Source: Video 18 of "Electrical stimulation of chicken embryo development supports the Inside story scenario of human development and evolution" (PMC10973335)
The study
The author applies brief electric pulses to the heads of live chicken embryos at about 3 to 4 days of development, films the tissue, and asks how changes in tissue tension affect the shape and position of the head and brain vesicles.

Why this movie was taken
It is an example at a pulse amplitude of 0.3 V, near the upper end of the range explored (0.01 to 0.5 V). Paired tungsten electrodes, 500 µm apart, are brought almost into contact with the head in the midbrain area, a pulse (generally 1 s) is given, and the electrodes are quickly withdrawn; they are the two bright-tipped rods at the left in the first frame. Single panel, greyscale, unstained and unlabelled, with no fluorescent marker. The exact stage of this embryo is not stated. Magnification 4X; total time 48 min in 66 frames (about 44 s per frame if evenly spaced). No clock or scale bar is printed.

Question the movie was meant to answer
After a 0.3 V pulse, do the size, shape or orientation of the head change, and if so how and when?

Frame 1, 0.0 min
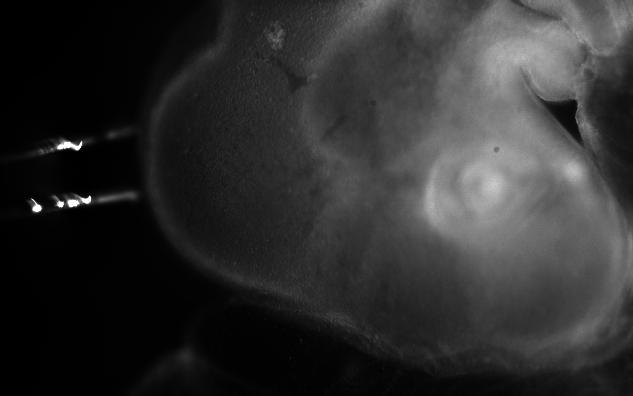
The head of a 3 to 4 day chick embryo is a set of fluid-filled brain vesicles, each walled by a thin neuroepithelium and wrapped in mesenchyme and surface ectoderm. In chick embryos generally, cerebrospinal fluid pressure inflates these vesicles while the wall resists through its stiffness and actomyosin tension, so head shape reflects a balance between the two. The cephalic flexure makes the midbrain the most prominent bulge.

Here the midbrain forms the smooth dome facing the electrodes. Its interior scatters little light, as expected of a fluid-filled lumen under a thin wall, and the notch along its upper margin is probably the isthmus, leading to the hindbrain. The eye shows concentric lens and optic cup; the bright spot beyond it is probably the nasal pit, with the forebrain below. Rounded facial or pharyngeal arch tissue lies across a dark cleft from the face.

The electrodes are at or almost at the midbrain surface, so this frame is the reference state. The dome is convex and unwrinkled, consistent with an inflated vesicle, and shows no obvious indentation. A single frame cannot show whether the pulse has been given. The test is whether it shifts the balance, perhaps by triggering calcium-driven actomyosin contraction, enough to shrink, reshape or rotate the head; the eye and cleft serve as landmarks.

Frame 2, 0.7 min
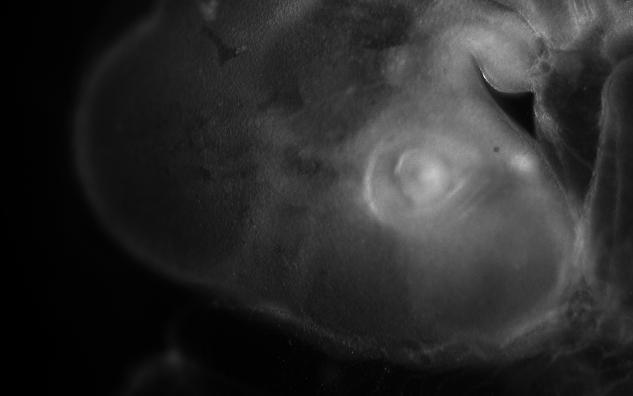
The head has not visibly shrunk or recoiled from the stimulus. The electrodes have been withdrawn, so the pulse has presumably been given, and the midbrain dome remains convex, unwrinkled and undented. That argues against vesicle collapse or strong wall contraction within this first interval.

Instead the head has moved toward where the electrodes stood. The midbrain, eye and nasal region all shift, and the adjoining arch tissue travels with them, while the out-of-focus tissue beneath the midbrain barely moves, so stage movement alone does not explain it. The midbrain advances slightly more than the nasal region. The head therefore seems a few percent longer and perhaps rotated by a few degrees, although refocusing or a roll, suggested by the sharper lens and optic cup and blurrier dome, could mimic both.

A change in tissue tension could be extending the head, but withdrawing electrodes may have dragged or released it. With only two frames these cannot be separated; continued movement without the electrodes would favour a tissue response.

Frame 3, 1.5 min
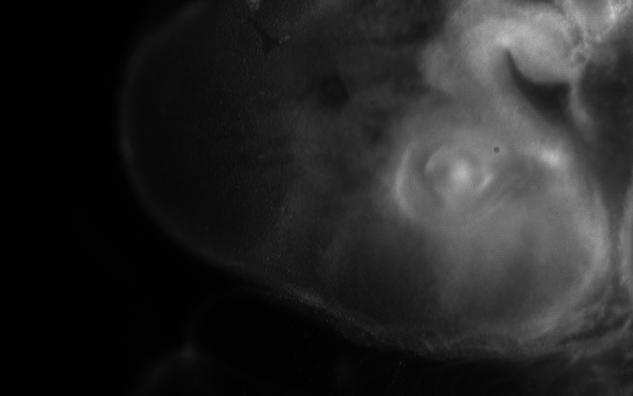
The head has reversed direction with no electrodes present: the midbrain dome, eye and nasal region now retreat from the stimulation site, and the arch tissue goes with them. Tissue beneath the midbrain shifts the same way by roughly a third as much as the dome and half as much as the eye, so some whole-preparation drift is likely, but the head moves beyond it. The return is only partial: the midbrain gives back about 60% of its advance and the eye about half, so the head still stands nearer the former electrode position than it did at contact.

The midbrain retreats about half as far again as the eye and nasal pit, leaving the head about 3% shorter, and its side wall also turns by two or three degrees toward the hindbrain while the face hardly turns. The dome stays smooth and convex, so the vesicle has not collapsed. The cleft margins have blurred, meaning the head also changed depth or was refocused, which could foreshorten it.

Elastic return after release from the electrodes fits, as does delayed actomyosin contraction, which in other embryonic tissues can build within a minute or so. Spontaneous embryo or amnion movement is also possible. Continued retreat would favour active contraction.

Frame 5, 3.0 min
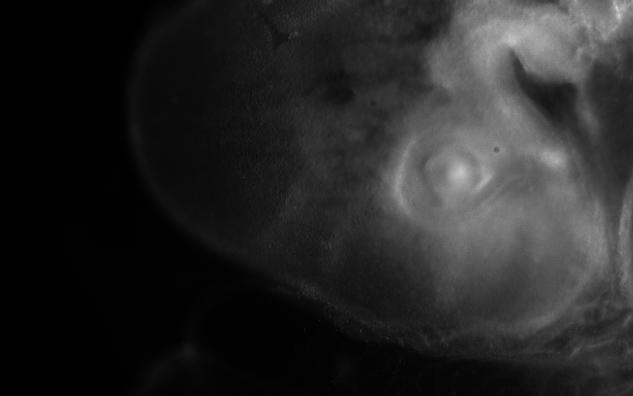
The midbrain is still drawing back toward the eye and has begun to turn toward the hindbrain side. The dome's leading edge retreats in each step, leaving the midbrain-to-eye distance about 3% shorter while the lens and nasal pit hold nearly still. The dark mark on the midbrain roof and the internal shadow between midbrain and eye move inward and toward the hindbrain, a turn of about two degrees. The lower forebrain follows slightly, shifting toward the midbrain, so the face is starting to turn too. Tissue beneath the midbrain stays put, so drift cannot explain this step.

The shortening is mostly local: the projected area of the midbrain wall falls by about 5%, and of the region between midbrain and eye by about 8%, against about 1% for the face. Gradual shortening without electrodes fits slow tension build-up, probably actomyosin contraction in neuroepithelium or surface tissue, better than quick elastic return, although viscoelastic creep remains possible. The dome stays smooth and convex, so the wall is shortening without buckling, perhaps displacing fluid to other vesicles.

The arch edge by the cleft also shifts away from the midbrain, and the optic cup rim looks sharper, so a slight roll could be foreshortening the dome.

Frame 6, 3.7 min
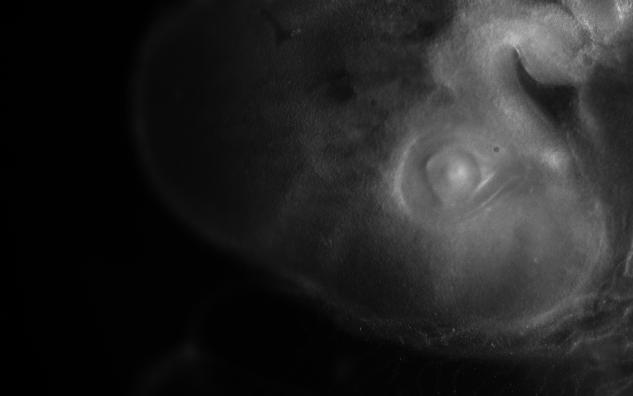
The midbrain continues to draw in slightly toward a nearly stationary eye and nasal pit, but the step is small, about 1% of the midbrain-to-eye distance. The dome's rim has also blurred, so that figure is uncertain. The dome remains convex and unwrinkled, so its wall is still supported by fluid pressure, with no sign of collapse. Slow actomyosin contraction or viscoelastic relaxation would both fit.

The clearer change is in depth. The lens, optic cup and paired lines beside the lens, probably the lips of the optic fissure, sharpen together while the midbrain blurs. The head has either tilted or shifted toward or away from the lens, or been refocused. Blurring of the tissue beneath the midbrain favours an overall focal shift, which weakens the case for pure contraction. The fissure lines keep their angle, so the eye has not visibly rotated in the image plane.

Tissue across the lower cleft moves away from the face, widening the gap, although the focal change may contribute.

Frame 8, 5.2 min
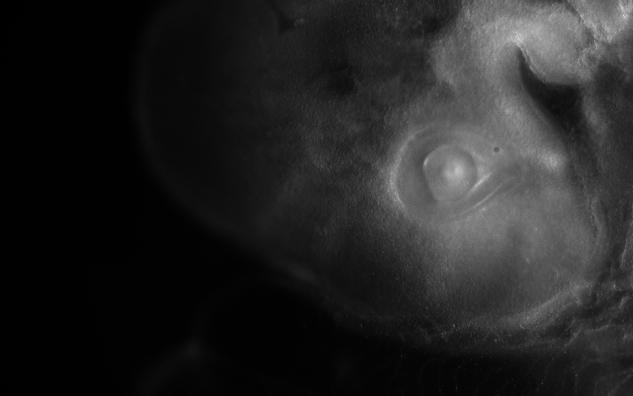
The whole head is now turning backward: the midbrain swings toward the hindbrain side while the eye and forebrain shift toward the midbrain, so the face begins to lift away from the arch and chest. Midbrain wall and face each turn by about 2.5 degrees over the two steps, in the same sense, which is opposite to normal flexion, a retrograde turn. The internal shadow and the dark mark on the midbrain roof travel furthest, toward the hindbrain; the lower forebrain moves about twice as far as the lens, and the nasal pit moves nearly as far as the lens, as expected of a swing about a hinge near the nasal and arch side.

The midbrain-to-eye distance falls roughly another 2%. The projected midbrain wall loses about 3% of its area while the face changes by less than 1%, so shortening still belongs mainly to the midbrain. Tissue beneath the midbrain also moves slightly toward the eye, so the rim's share could be drift, but drift cannot explain opposite movements within one head.

The arch beside the upper cleft shifts away from the midbrain. Slow tension along the dorsal neuroepithelium or surface tissue could probably pull the head back, though a tilt or refocus remains possible. The dome remains convex, without collapse.

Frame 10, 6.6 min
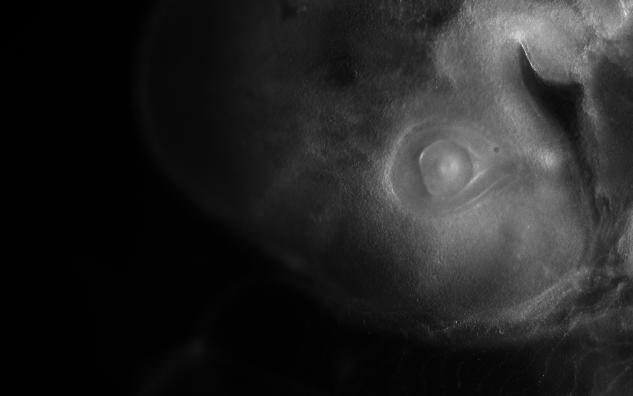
The backward turn of the head continues at full pace: midbrain wall and face each turn by about another 2.5 degrees over the two steps, close to 2 degrees per minute. The midbrain's internal shadow moves toward the hindbrain, the lower forebrain moves toward the midbrain, and the lens covers about two-thirds and the nasal pit about half of the forebrain's distance, all steadily across both steps. The forebrain's lower margin rises toward the eye. Tissue beneath the midbrain moves the other way, toward the eye, so whole-preparation drift cannot explain this.

The midbrain rim barely moves and has blurred further, but with the eye approaching it the midbrain-to-eye distance falls by about 1.5%. The midbrain wall's projected area falls by about 3%, against about 1% for the face. The head is therefore both turning and narrowing in its midbrain part. The face recedes from the lower cleft, where arch or membrane tissue becomes visible.

Motion that has not slowed more than five minutes after electrode withdrawal fits a slow tension imbalance, perhaps actomyosin-driven, better than simple elastic recoil, which should be fastest at the start. Viscoelastic recovery, fluid loss from the vesicles or embryo movement remains possible. The dome stays convex, without collapse.

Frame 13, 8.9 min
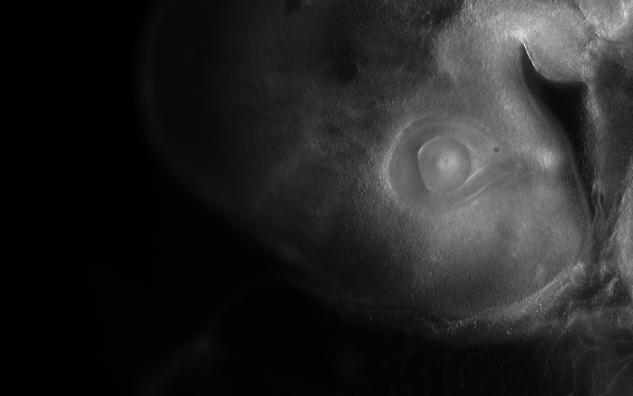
The head is still turning backward, but the movement is tapering sharply: midbrain wall and face slow together from about 1 degree per minute to less than half that, adding about 1.5 degrees over this interval. Eye and lower forebrain travel by similar amounts while the nasal pit moves only about a third as far, which is what a swing about a hinge on the nasal and arch side would produce. The lens slows gradually rather than stopping after one step. The lens and optic fissure keep their arrangement, so the eye is not visibly deforming.

The midbrain rim edges toward the eye by perhaps 1%, but tissue beneath it moves the same way by at least as much, so this alone is not secure evidence of wall contraction. The midbrain wall's projected area still falls by about 2.5% while the face's does not change. The dome stays smooth and pressure-supported.

Beyond the lower cleft, arch or body tissue slides into view toward the face, and the strands in the cleft shift the same way. The face may therefore be partly carried by its attachments or by posture changes.

Deceleration fits viscoelastic relaxation, or an actomyosin-driven tension imbalance nearing a new balance.

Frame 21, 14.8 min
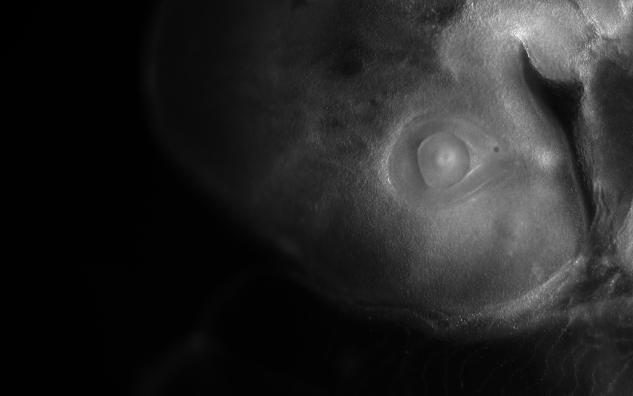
The head keeps drawing together and swinging slowly, so the tapering at 8.9 min was not an endpoint. The midbrain rim moves inward by roughly 2% of its distance to the eye while tissue beneath it drifts the other way, making local shortening or roll more credible than whole-preparation drift, although the rim is still blurred.

The lens climbs gradually toward the hindbrain side and the forebrain's lower margin rises with it, but the nasal pit gains no such height. The face is therefore rotating slightly or rolling out of plane, and newly crisp texture behind the eye supports a depth change. Across the upper cleft, the arch margin moves toward the face and narrows the gap, so movement extends beyond the brain.

Slow progress at this stage could reflect sustained actomyosin tension or viscoelastic creep; posture change remains possible. The dome stays convex, so contraction, if present, has not collapsed the pressurised vesicle.

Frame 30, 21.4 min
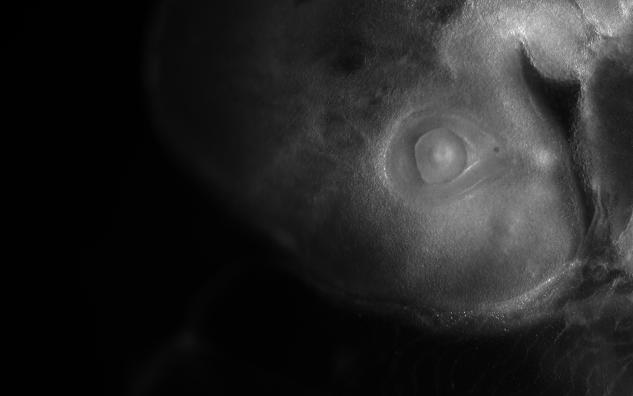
The head keeps drawing together, but very slowly, as its backward turn creeps on by about 1 degree in more than six minutes. The eye moves toward the midbrain and hindbrain side by less than a tenth of a lens diameter, and the nasal pit shifts by half as much, mostly toward the midbrain. The blurred midbrain rim edges slightly inward to meet the eye, so the midbrain-to-eye distance falls by roughly 1.5%. Tissue between the two also narrows by a few percent in projected area while the face loses less than 1%, so the shortening has slowed rather than stopped.

Tissue beneath the midbrain moves away from the eye by more than the head does, so settling of the preparation or a posture change could contribute to this phase, although the rim moves against that drift. The forebrain's lower margin rises slightly and its surface speckles sharpen, which suggests continued roll or a focus change. The tissue at the lower cleft also shifts, so the attachments may be moving with the face.

An approach to a new balance between wall tension and fluid pressure is plausible, with any actomyosin contraction fading; slow viscoelastic settling fits equally well. The midbrain stays convex, and the lens and optic fissure keep their arrangement.

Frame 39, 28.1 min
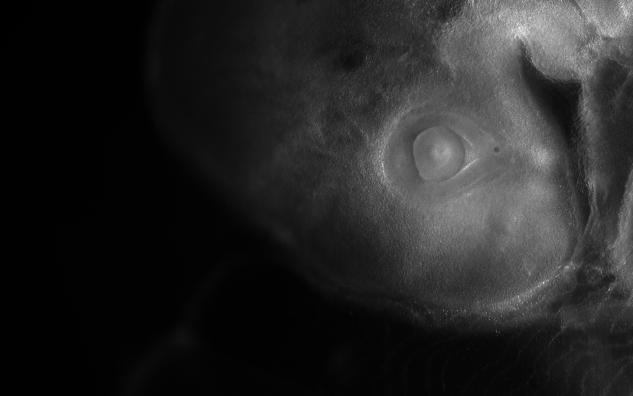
The head has nearly settled. What remains is slow creep in the same direction as before, with no sign of a new contraction or of re-expansion toward its earlier shape. The lens edges toward the midbrain and hindbrain side by only about a twentieth of its diameter in nearly seven minutes, the nasal pit moves half as far, and the face turns by less than a degree. The forebrain's lower margin rises somewhat more. The midbrain rim and the internal shadow shift by even less, toward the eye and hindbrain side, so the midbrain-to-eye distance still shortens by about 1%, and the tissue between them loses about 3% of its projected area while the face hardly changes. A trace of narrowing therefore persists alongside the residual turn.

Arch or body tissue beyond the lower cleft slides toward the face, while tissue beneath the midbrain moves away from the eye. Posture change or settling could therefore account for part of this phase. Finer texture behind the eye again suggests a depth change.

The lack of recoil means the altered shape is being held, probably by sustained wall tension or slow viscous relaxation. The dome remains convex, so fluid pressure still supports it.

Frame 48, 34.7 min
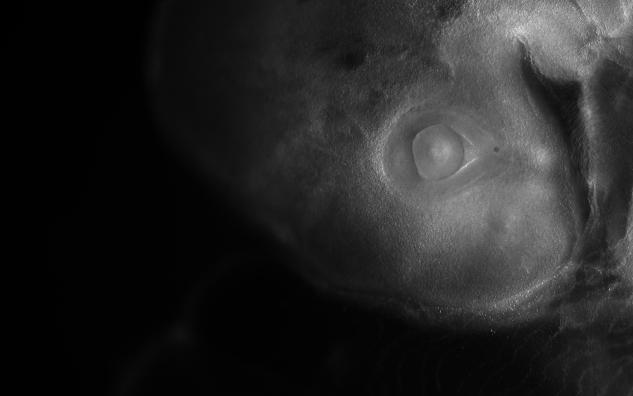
The head is now essentially holding its shape, with neither renewed contraction nor recoil. Over nearly seven minutes the lens creeps by only a few hundredths of its diameter toward the hindbrain side, the nasal pit and the internal shadow between midbrain and eye move even less, and the blurred midbrain rim shows at most a trace of inward shift. Midbrain and face turn by only about 0.3 degrees, and the forebrain's lower margin rises very slightly, so the backward turn has almost run out.

Tissue beneath the midbrain still drifts away from the eye, more than the head moves, so some settling or posture change continues independently of head shape.

The strands and facing tissue in the cleft shift and blur back and forth without net progress, and the face's edge there gains and loses its fine texture. This is probably transmitted embryo motion, perhaps heartbeat sampled too sparsely to resolve, rather than a slow stimulus response.

A lasting shape without recoil fits a new balance between wall tension and fluid pressure, but relaxed viscoelastic tissue would look the same.

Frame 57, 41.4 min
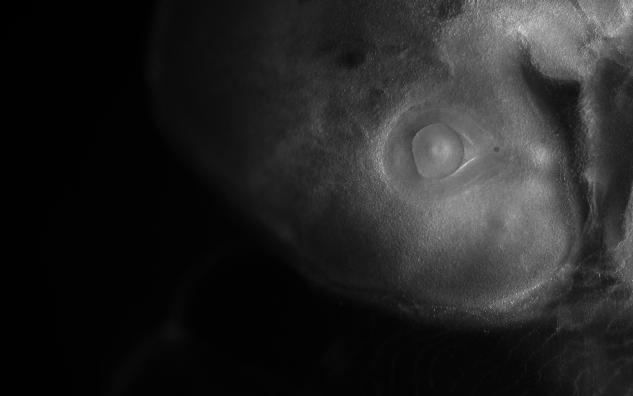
The head keeps its altered shape, with no new contraction and no return toward its starting form. Over nearly seven minutes the lens shifts toward the hindbrain side by only about two or three hundredths of its diameter, which is close to the limit of detection. The nasal pit, the internal shadow between midbrain and eye and the blurred midbrain rim show no secure movement. The forebrain's lower margin rises very slightly at most, so the backward turn of the face has all but ended.

Tissue beneath the midbrain continues to drift away from the eye while the head stays put. Its drift is therefore largely uncoupled from head shape and probably reflects settling or membrane movement.

In the cleft, the strands and facing tissue again shift and blur reversibly without net progress, so the embryo is probably still moving, perhaps through its heartbeat or amnion. The head holds its form despite this repeated jostling, which fits a stable balance of wall tension and fluid pressure, but does not show that active actomyosin tension maintains it.

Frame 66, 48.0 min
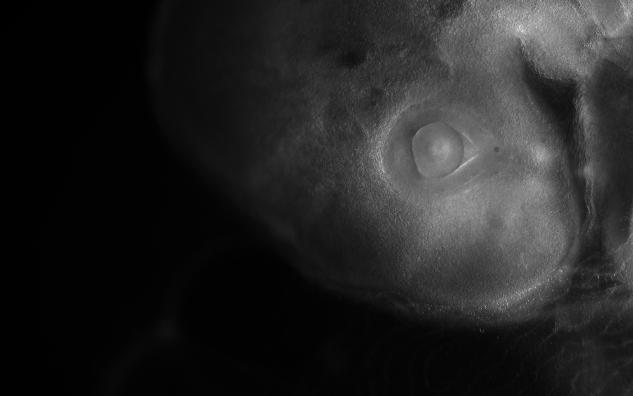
The head ends the recording in the form it has held since about 28 min, with no secure new contraction and no recoil. The lens, nasal pit and internal shadow between midbrain and eye stay in place to within about a fiftieth of a lens diameter, the blurred midbrain rim shows no reliable shift, and the forebrain's lower margin rises by a trace at most. The dome remains convex, so fluid pressure still supports the wall.

Tissue beneath the midbrain keeps drifting slightly away from the eye, uncoupled from the head. The strands and facing tissue in the cleft still shift and blur reversibly, so the embryo is probably alive and moving, though a heartbeat cannot be resolved.

Across the movie, the head responds with a quick advance and partial return, then a backward turn of about 12 to 13 degrees after 1.5 min that carries the face off the chest, mostly by 9 min, then a plateau. The midbrain wall loses about a quarter of its projected area over the same period, the face only about 7%. Actomyosin tension settling into a new balance could explain this, but fluid loss, electrode contact, viscoelastic creep, posture and depth changes remain alternatives without an unpulsed control.

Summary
The 3 to 4 day chick head is a chain of fluid-filled brain vesicles, inflated by lumen pressure (PMC7618324) against the tension of their walls. After the electrodes withdrew, the head lurched forward and by 1.5 min had returned only about half to two-thirds of the way. It then turned backward, at roughly 1 to 2 degrees per minute until about 6.6 min, and slowed sharply by 9 min. Slight creep followed to about 28 min, and the form was held to 48 min without recoil.

The turn is retrograde, opposite to normal flexion: the midbrain swings toward the hindbrain side and the lower face draws off the tissue facing it. Midbrain and face turn together, by about 12 to 13 degrees after 1.5 min. The projected midbrain-to-eye distance falls by about 14%. The dome stays convex, so the vesicle does not collapse. Actomyosin tension could drive this; fluid loss, viscoelastic creep, posture change or electrode contact could too.

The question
Partly answered. Orientation clearly changes: 1.5, 5.2 and 8.9 min show the head turning backward, and 28.1 and 48.0 min show the new position held. Projected size also changes, mainly in the midbrain, whose visible wall loses about a quarter of its area while the face loses about 7%. Narrowing in both directions is more than a simple roll would give, so real constriction is likely, but the midbrain is blurred, part of it leaves the field and depth is not measured.

The timing follows electrode withdrawal, but there is no pre-pulse baseline or unpulsed control. In the author's companion movies, a similar but much smaller and slower backward turn, of a few degrees over 90 min, follows handling without a pulse, and a large one with brain shrinkage follows bleeding. This movie therefore cannot show that the current, rather than contact or a fall in blood pressure, caused the movement.

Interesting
The backward turn does not slow from the outset: it keeps its pace until about 6.6 min, then fades within about three minutes. Simple elastic recoil should be fastest at the start, so a force that builds or persists for minutes is likelier, either wall tension or falling fluid pressure. Moderate confidence. Compare pulse, sham contact and blebbistatin while recording heartbeat.

The midbrain wall narrows while the face keeps nearly its full area, although both turn together. This could mean local contraction near the electrodes, or that the thinnest, most inflated vesicle shrinks most when pressure falls. Fairly confident of the pattern, not its cause. Optical coherence tomography, with lumen pressure measured, would separate them. The apparent 10 to 15% separation of eye and nasal pit arises almost entirely in the first 1.5 min, while the eye is out of focus, so it is probably tilt or focus.

The lens outline becomes sharp and the presumed optic fissure looks more tapered by 28.1 min. Tilt or focus probably explains this, but tension transmitted to the optic cup could bring the fissure lips together. Low confidence. Image the labelled fissure in depth before and after pulses and sham contact.

